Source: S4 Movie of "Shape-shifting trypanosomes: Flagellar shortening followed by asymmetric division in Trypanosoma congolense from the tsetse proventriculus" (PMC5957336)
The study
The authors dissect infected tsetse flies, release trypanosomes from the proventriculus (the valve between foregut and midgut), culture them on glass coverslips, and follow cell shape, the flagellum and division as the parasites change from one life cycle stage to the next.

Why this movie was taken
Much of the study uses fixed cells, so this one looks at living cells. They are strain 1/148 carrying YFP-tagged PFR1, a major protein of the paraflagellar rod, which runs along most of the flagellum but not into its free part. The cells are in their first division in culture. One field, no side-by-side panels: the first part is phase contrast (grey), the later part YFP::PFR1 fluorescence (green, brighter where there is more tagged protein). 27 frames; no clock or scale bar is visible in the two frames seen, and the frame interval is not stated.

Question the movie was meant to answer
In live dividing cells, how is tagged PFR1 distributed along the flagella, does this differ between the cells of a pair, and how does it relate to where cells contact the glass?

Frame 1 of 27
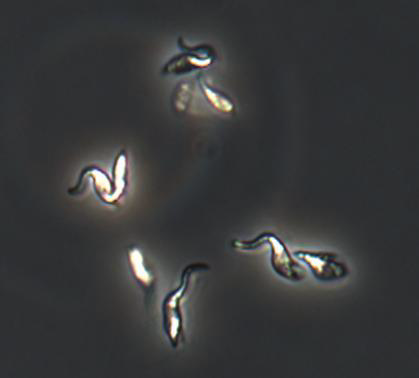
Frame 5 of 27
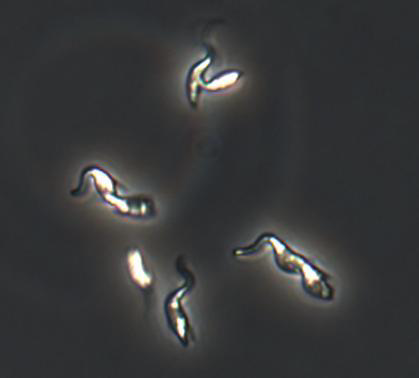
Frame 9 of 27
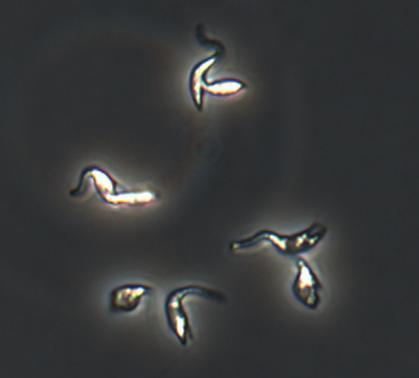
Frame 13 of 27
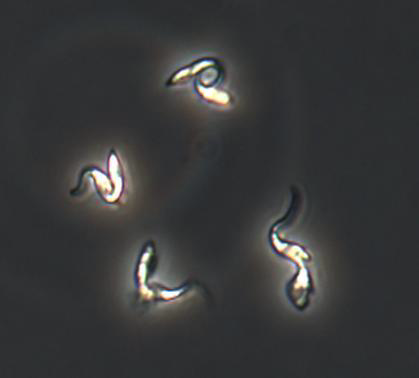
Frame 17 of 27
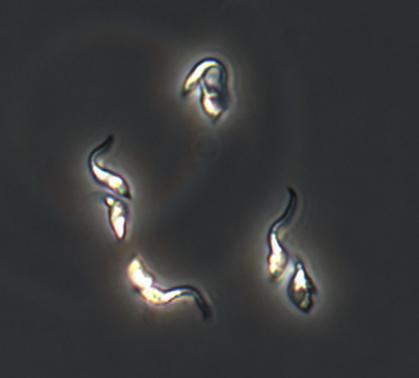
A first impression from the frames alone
Siblings without a clear PFR1 patch seem to have their own anchor at the tapered end. The small lower sibling turns and flips in frames 1-12 while the far end of its thin process stays in nearly the same place, away from its partner's rear. The left sibling's tapered end stays close to one place as the partner's rear moves away between frames 14 and 16, and the near end of its rod is steady later. The right stout sibling pivots about its tapered end. A bridge to a moving partner should drag that end along. Inference: the siblings may hold the glass by the flagellar tip, a patch-free mode different from the partner's mid-flagellar hold. The division might then yield two attached cells with different anchors rather than one attached and one dispersing cell.

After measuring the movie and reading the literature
Daughter parasites seem to anchor themselves
In two of three dividing pairs examined, the small daughter parasite stays held at one place along its own flagellum while its mother's rear moves away, as the paper itself says and draws.

The missing tests come first: this movie has no surface-contact channel, no membrane marker and no removal of the partner, so what holds the daughters cannot be proved from it.

Trypanosoma congolense from the tsetse proventriculus sticks to glass by its flagellum and then produces a small daughter. The first reader proposed that three daughters without a bright PFR1 patch hold on by their own anchor at the tapered end.

Two of the three do have a still stretch of their own. In seven of seven fluorescence frames the held part of the left and lower siblings' rods stays within about 1-2 px, while the left rod's free part sweeps about 20 px, and the lower mother's rear leaves its place in frame 20. Median min/max brightness is 0.54 and 0.59 in the held parts, 0.66-0.75 in the mothers' patches and 0.04-0.09 in the siblings' free parts. In phase contrast the lower process end, where visible, stays within a few pixels although the partner's rear jumps about 60 px between frames 12 and 13. Frames 1-12, the reader's main evidence, are a weak test because the partner's rear hardly moves.

Some measurements go against the reading. The right sibling's fixed rod merges with the mother's patch, and its tapered end wanders 10-15 px. The lower sibling's outermost end scores only 0.17, so a hold by the tip itself is not shown. A stretch of the left mother beside her patch scores 0.47, so stillness alone is not adhesion. In S5 the daughter's end follows the mother. S6 agrees in one swing of the mother; S3 cannot decide.

The best explanation for the left and lower pairs is that the daughter's flagellum has formed its own attachment, at about 80%. A bridge to the mother's rear fits poorly there; sticking to the mother's fixed mid-flagellum or its surrounding material is not excluded, most of all in the right pair.

This is already in the source paper. It says that the daughter's flagellum forms its own attachment as division progresses, that both cells are attached by their flagella after abscission, and that attached daughters lack the patch. Fig 9D and 9J show it by electron microscopy, Fig 11 draws it and Table 1 gives a patch in 6 of 355 daughters. Fig 5H, where most early daughters are lost after calcium treatment, fits the tethered daughter in S5. Nor is a patch-free hold a separate mode: mothers attach before the patch appears. What is left is a small live confirmation in two pairs.

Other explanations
(1) Cytoplasmic or microtubule bridge to the mother's rear. For: Fig 5H, Fig 10, S5. Against: still rod in 7 of 7 fluorescence frames and the 12->13 jump. About 10% for left/lower, 30% for right. (2) Daughter's flagellum stuck to the mother's fixed mid-flagellum or its pool of matter, not directly to glass; the paper describes the daughter as apparently tethered to the centre of the mother by its free flagellum, and Fig 9J's tip lies beside the mother. Such a hold would also ignore the mother's rear. About 10% for left/lower (held spot 25-30 px away), quite possible for right and for S6. (3) Drift, focus or repeated frames: unlikely; patch centroids move under about 2 px while free parts move. (4) Chance stillness in 7 frames, or passive stillness next to a held point: not fully excluded; the left mother's front shows that a stretch beside a hold can score 0.47/0.71.

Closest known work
Nearest: PMC5957336 (source, opened, main passages read): same cells and same conclusion, from fixed cells, SEM and detergent treatment; left as new is only live tracking in 2 pairs. PMC5039179 (T. vivax in tsetse; opened at matching passages only): flagellar attachment, rosettes and asymmetric division; no mother-against-daughter anchor tracking in those passages. PMC11520290 (Crithidia fasciculata; abstract opening in search, one targeted read gave no match): flagellar attachment and differentiation on artificial surfaces; not read further.

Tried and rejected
Frames 1-12 as a bridge test (the partner's rear hardly moves there). Separate anchor in the right pair (min/max merges with the mother's patch) and top pair (one merged patch). Hold at the very tip in the lower cell (0.17/0.53). Min/max alone as proof of adhesion (left mother's front scores 0.47/0.71). S5 as a repeat (contrary result). S3 (anchor not resolved). Phase tracking of the lower process in frames 13-18 (mostly halo).

